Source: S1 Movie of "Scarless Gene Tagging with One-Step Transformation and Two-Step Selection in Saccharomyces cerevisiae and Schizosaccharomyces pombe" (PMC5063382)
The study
The authors develop a way to fuse fluorescent proteins to yeast genes at their own chromosomal loci without leaving a selection marker or other extra sequence, and apply it to several genes, including the eleven Rab GTPases of budding yeast.

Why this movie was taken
Ypt1 is an essential Rab GTPase that carries lipid (prenyl) anchors at its C-terminus, needed for membrane attachment, so it was tagged at its N-terminus. Living S. cerevisiae cells (W303 background) express mNeonGreen-Ypt1 from the endogenous locus; no other treatment is described. Single greyscale panel: brightness is mNeonGreen fluorescence, reporting where the tagged Ypt1 is. Exponentially growing cells were imaged on agarose pads at room temperature with an inverted fluorescence microscope, 100x oil objective. The printed clock runs from 0 to 19.8 s over 100 frames, so about 0.2 s per frame. Scale bar 5 µm.

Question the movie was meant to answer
How is tagged Ypt1 distributed inside living yeast cells, and does that distribution change over seconds?

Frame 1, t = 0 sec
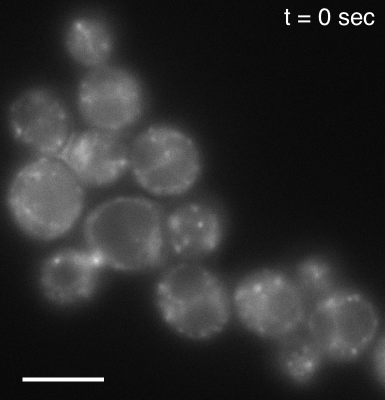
Ypt1, the yeast Rab1, is a molecular switch for early secretory traffic. In other work, the exchange factor TRAPPIII loads it with GTP on membranes, where it recruits tethers that help ER-derived vesicles dock, and GDI shields the prenyl anchors of the inactive form in a soluble pool (PMC8204860). Budding yeast scatter separate Golgi cisternae through the cytoplasm, and GFP-Ypt1 there marks many mobile dots, first at the ER-Golgi intermediate compartment, before the cis-Golgi, and again at the trans-Golgi (PMC10950332).

That is largely the state here: most cells carry several mNeonGreen-Ypt1 puncta, many near the cortex, over a diffuse signal. The puncta are probably a mixture of these early and late compartments, though no second marker confirms this; the diffuse pool probably combines GDI-bound Ypt1 with out-of-focus membranes. Large dim rounded areas are probably vacuoles, which exclude the protein and in some cells press the labelled cytoplasm into a thin rim. Small buds or daughter-sized cells also contain puncta, and one strong focus sits where a small cell meets a larger neighbour, possibly a bud neck.

This punctate membrane pattern suggests that the N-terminal tag leaves the lipid anchors working. The coming seconds can show compartments moving, appearing or fading, but not GTP state directly.

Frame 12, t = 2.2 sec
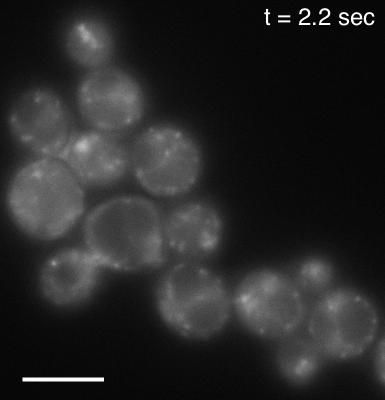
Ypt1-bearing compartments are moving within about two seconds, while the cell outlines and the dark, probable vacuoles barely shift, so the change is inside the cells. Mobility is uneven. One punctum near the middle of a large cell barely moves, whereas the crowded cell beside it keeps rearranging: its broad labelled patch fades by 0.8 s, and a bright focus begins to form near its edge at 2.2 s. In the topmost small cell, the label grows from a spot into a short streak, perhaps neighbouring compartments lining up or one turning.

In other work, GFP-Ypt1 on a single yeast compartment peaks about 30 s before the cis-Golgi marker Mnn9 replaces it (PMC10950332). That is far slower than these changes, so most of this is probably compartments wandering through a thin focal plane rather than Ypt1 loading or release, though one plane cannot exclude either.

The strong focus between the small cell and its larger neighbour persists to 0.8 s, then spreads by 1.2 s into a dimmer streak that stays at the junction, which suggests a mobile compartment or cluster held near that site rather than a fixed neck structure.

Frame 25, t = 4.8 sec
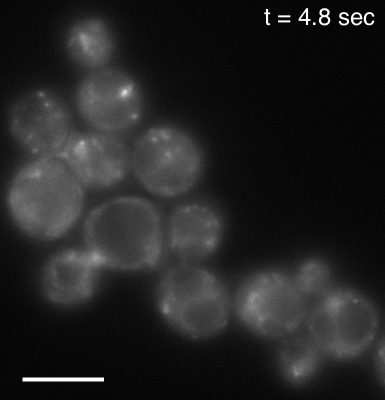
Ypt1 compartments keep changing position and arrangement over a second or so, each cell on its own schedule. In the cell just below the topmost small one, a hazy patch at 3 s becomes a compact bright focus by 3.6 s, briefly looks double-lobed, blurs, then sharpens again by 4.8 s. In the adjacent crowded cell, the focus shifts about half a micrometre toward the cell edge, is sharpest from about 3.2 to 3.8 s, and spreads into a dimmer patch by 4.2 s, so it stays soft just as its neighbour's resharpens.

Passing from haze to a sharp spot and back fits compartments, or a cluster of them, drifting through the focal plane better than steady Ypt1 loading, though brief clustering is possible. A whole-field focus shift cannot explain opposite changes in neighbours.

Other compartments barely travel: a pair of cortical puncta in the left-hand cell and the central one in the large cell remain, perhaps tethered or confined. Label also tightens again where the small cell meets its larger neighbour by 4.8 s, so Ypt1 membranes linger at this possible neck.

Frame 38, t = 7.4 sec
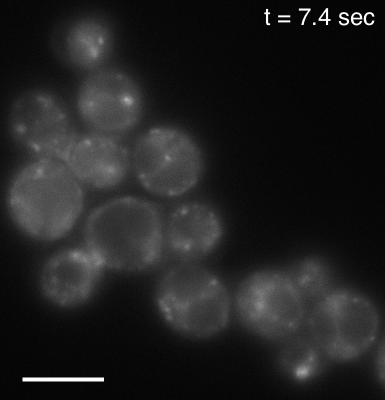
Single Ypt1 compartments now keep their identity for several seconds while jostling locally. In the cell below the topmost small one, the bright focus persists throughout, ending only about half a micrometre from its start. It gains a neighbouring lobe toward the cell edge around 6 s, then becomes more compact again. A second cisterna passing close is the simplest reading, though a tubule or brief contact could look the same. The weaker cortical punctum below it fades within about half a second, probably by leaving the focal plane.

Elsewhere, the crowded cell's patch dwindles to a small punctum as haze gathers on its opposite side, and label in the lowest small cell condenses into a strong focus. In the two-vacuole cell, a cortical focus that holds until about 6.8 s lengthens along the cortex by 7.2 s and looks broken into adjoining puncta by 7.4 s, perhaps clustered compartments spreading out in the narrow cytoplasm beside the vacuoles.

The large cell's central punctum still holds, beside a dim region that may be a vacuole limiting its movement. The left-hand cell's cortical pair loses its sharp outline by 7.4 s, so any confinement there is loose.

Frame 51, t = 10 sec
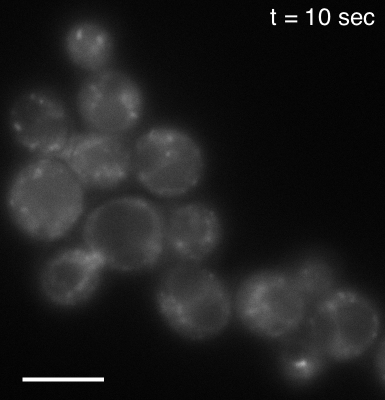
A Ypt1 compartment that had held together for several seconds now loses its compact form in well under a second. In the cell below the topmost small one, the bright focus stretches toward the cell edge by 8.2 s. By 8.8 s it is a dimmer patch, with a separate punctum nearer the cortex, and both remain at 10 s. A cluster of cisternae separating, or moving out of focus as another arrives, probably explains this better than wholesale Ypt1 release, because label stays nearby; fission is possible but unresolved.

The large cell's central punctum nearly vanishes at 9.6 s and is back at 10 s close to its old place. So rapid a return suggests a loosely confined compartment bobbing through the focal plane, not one losing and reloading its Rab.

The topmost cell's label passes from an arc to one edge focus, then to two separate foci. The lowest small cell keeps its strong focus, which shifts and ends as a short streak. Label also persists at the possible neck, so mobility remains local and uneven.

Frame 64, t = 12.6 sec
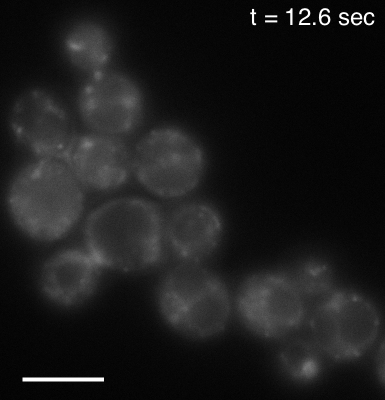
Ypt1 compartments now appear at new sites within individual cells. In the cell below the topmost small one, the patch and cortical punctum toward one side soften by 11.2 s. A punctum then sharpens on the opposite side by 11.8 s, and another appears at the border with the topmost cell by 12.2 s; both are present at 12.6 s, the border one about half a micrometre along if it is one object. Their sudden appearance is best explained by compartments entering the focal plane, though recruitment of Ypt1 from the soluble pool is possible. The border punctum could lie at a bud neck, and a weaker spot faces it inside the topmost cell, but nothing here shows that the cells are connected or that it crosses.

The small cell that was almost featureless at 10 s also gains a focus, which ends as a short bent streak, while the lowest small cell's focus broadens and shifts toward its edge.

The large cell's central punctum leaves its old site, shifting about 0.4 µm by 10.6 s, and then comes and goes faintly near the new position, so it is held only loosely. Label persists at the possible neck beside the larger neighbour.

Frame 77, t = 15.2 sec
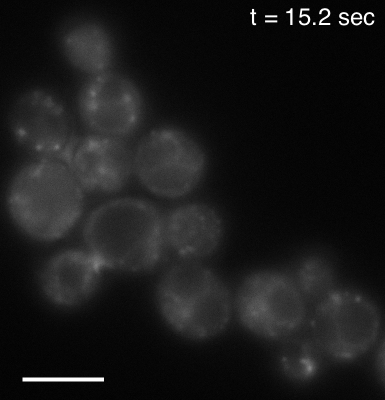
Ypt1 membranes now briefly line up across the border between the topmost cell and the cell below it. From 13 s a spot on each side lies close to the border. By 14 s the two have drawn out into one continuous line across it, still joined at 14.2 s, and by 14.4 s they are again separate foci, one in each cell. Three readings fit: a compartment stretched through a bud neck, two compartments meeting end to end there, or two overlapping in projection where the cells touch. A topmost cell that is the lower cell's bud would favour the first two, because growing buds must receive Golgi membranes, but no net transfer can be followed, since both foci stay on their own sides afterwards.

Elsewhere the pattern turns over locally. The topmost cell's bright edge streak fades over about a second, and the small cell that had just gained a focus loses it by about 14 s. The cell below the topmost one ends with several distinct puncta along its sides, and the left-hand cell regains strong cortical foci. Compartments crossing the focal plane probably explain most of this, though Ypt1 release or recruitment could contribute.

In the crowded cell, a broad patch narrows to a small inner punctum by 14.8 s, then softens. The lowest small cell's focus becomes a short curved structure. Label at the possible neck beside the large vacuole persists, changing only in shape, perhaps as membranes trapped in wedged cytoplasm.

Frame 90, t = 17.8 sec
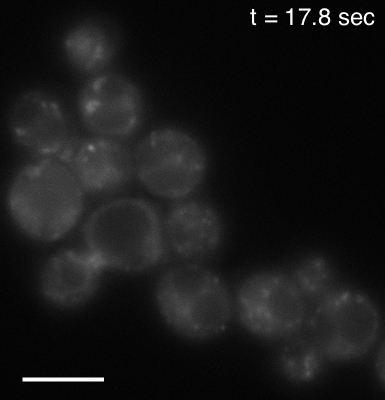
A Ypt1 compartment now makes the quickest, most complete visit seen so far. In the small cell beside the large single-vacuole cell, haze gathers at the margin facing that neighbour at 15.4 s and is a bright, sharp focus by 15.6 s. It moves nearly a micrometre between 16 and 16.4 s if it is one object, blurs at 16.8 s, and from 17 s leaves only a broad haze that thins by 17.8 s. Haze before and after the sharp phase is what a cisterna or tight cluster rising into the focal plane and leaving it would give; Rab loading and release would have to be unusually fast and would not need to begin and end out of focus. That pace could come from random motion or actomyosin transport, which so short a track cannot separate.

In the crowded cell, a compact punctum emerges near the cortex by 17 s and persists, while the left-hand cell's lower cortical pair blurs. The cell below the topmost one keeps strong label along one side, as its opposite upper punctum fades, and no line of label joins it to the topmost cell now. Label at the possible neck stays broad, consistent with trapped cytoplasm.

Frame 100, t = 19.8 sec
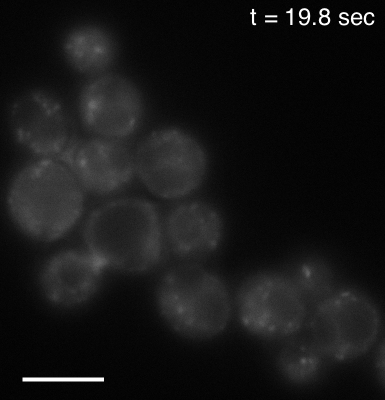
Ypt1 compartments end the movie still rearranging, and the overall pattern of scattered puncta over diffuse signal persists, as expected for a mobile, dispersed Golgi near steady state. In the crowded cell, the cortical punctum becomes a short arc at 18.4 s and then a focus farther along the margin, nearly a micrometre away by 18.8 s and a little farther at the end. The label passes through intermediate positions in successive frames, so one cisterna sliding along the cortex is the likeliest reading, although a second one taking over is not excluded.

The small cell at the top of the right-hand cluster gains a focus at 18 s, which moves inward and is strong by 18.8 s, while the lowest small cell's streak condenses and then resolves into two puncta, perhaps clustered cisternae separating. The large cell's central punctum is distinct until 19.4 s before softening. It lies about 0.35 µm from its position at the start once the cell's own slow shift is allowed for, which suits a loosely held compartment, though it may be a different one.

Over 20 seconds, position changes far more than overall distribution. Distinguishing movement from Ypt1 exchange would need a Golgi marker and volume imaging.

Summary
Ypt1 acts as a membrane-bound switch: in other work, TRAPPIII loads it with GTP, it then recruits vesicle tethers, and GDI holds the inactive form in solution (PMC8204860). Here, mNeonGreen-Ypt1 marks scattered puncta, probably ER-Golgi intermediate and Golgi compartments, over a diffuse pool and outside dim, probable vacuoles (0 s). The puncta rearrange locally. In the cell below the topmost one, a focus bright at 4.8 s is a broader patch with a cortical neighbour by 10 s, and several puncta line the sides at 15.2 s. At 14 to 14.2 s a line of label briefly joins that cell to the topmost one. The lowest small cell's label passes from a streak (10 s) to a curve (15.2 s) to two puncta (19.8 s). One focus visits another small cell sharply from 15.6 to 16.6 s, with haze before and after.

Signal falls by a similar proportion, nearly half, in most cells, probably through photobleaching, so dimming alone does not show Ypt1 release. Several upper cells slowly shift by a quarter to half a micrometre, so small displacements there are not all intracellular movement.

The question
The movie answers this partly. It clearly shows that tagged Ypt1 lies in multiple cytoplasmic and cortical puncta plus a diffuse signal, and that puncta change position, shape and visibility within seconds (fastest nearly a micrometre between 16 and 16.4 s). The general pattern persists to 19.8 s, so arrangement changes while type of distribution does not. This suggests that the N-terminal tag permits membrane association.

It does not prove that the puncta are Golgi, because there is no second marker; the same study's Rsp5 fusion also gives puncta. In other work Ypt1 appears twice as a compartment matures, before the cis-Golgi stage and again at the trans-Golgi (PMC10950332), so these puncta may be of both kinds. Nor can a single focal plane generally separate cisternae moving out of focus from Ypt1 loading or release, and GTP state is invisible.

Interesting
First, label crosses the border between the topmost cell and the one below at 14 to 14.2 s, then parts again. A compartment in a bud neck, two compartments meeting there, or overlap in projection would all fit. I am confident of the line, but not of a connection or transfer. Label also stays concentrated throughout where another small cell meets its larger neighbour, perhaps at a neck, in cytoplasm wedged beside the vacuole, or where blur from two cells adds up. A septin marker, cell-wall staining and volume tracking would decide both.

Second, mobility differs between sites. A cortical focus in the lower of the two left-hand cells stays within about 0.1 to 0.2 µm of one place for almost the whole movie. The large cell's central punctum holds to 10 s, shifts about 0.4 µm, and then is seen only intermittently. Attachment near ER exit sites or crowding by a vacuole could hold such compartments. My confidence is good for the first and moderate for the second. Volume tracking with Sec13 and vacuole markers, with and without latrunculin, would test confinement and actin's role.

Third, some foci become streaks, lobes or pairs, as in the lowest small cell. Cisternae may cluster, fuse or divide, but overlap in projection is equally possible, so confidence is low. Fast super-resolution volumes with early (Vrg4) and late (Sec7) Golgi markers could distinguish these.

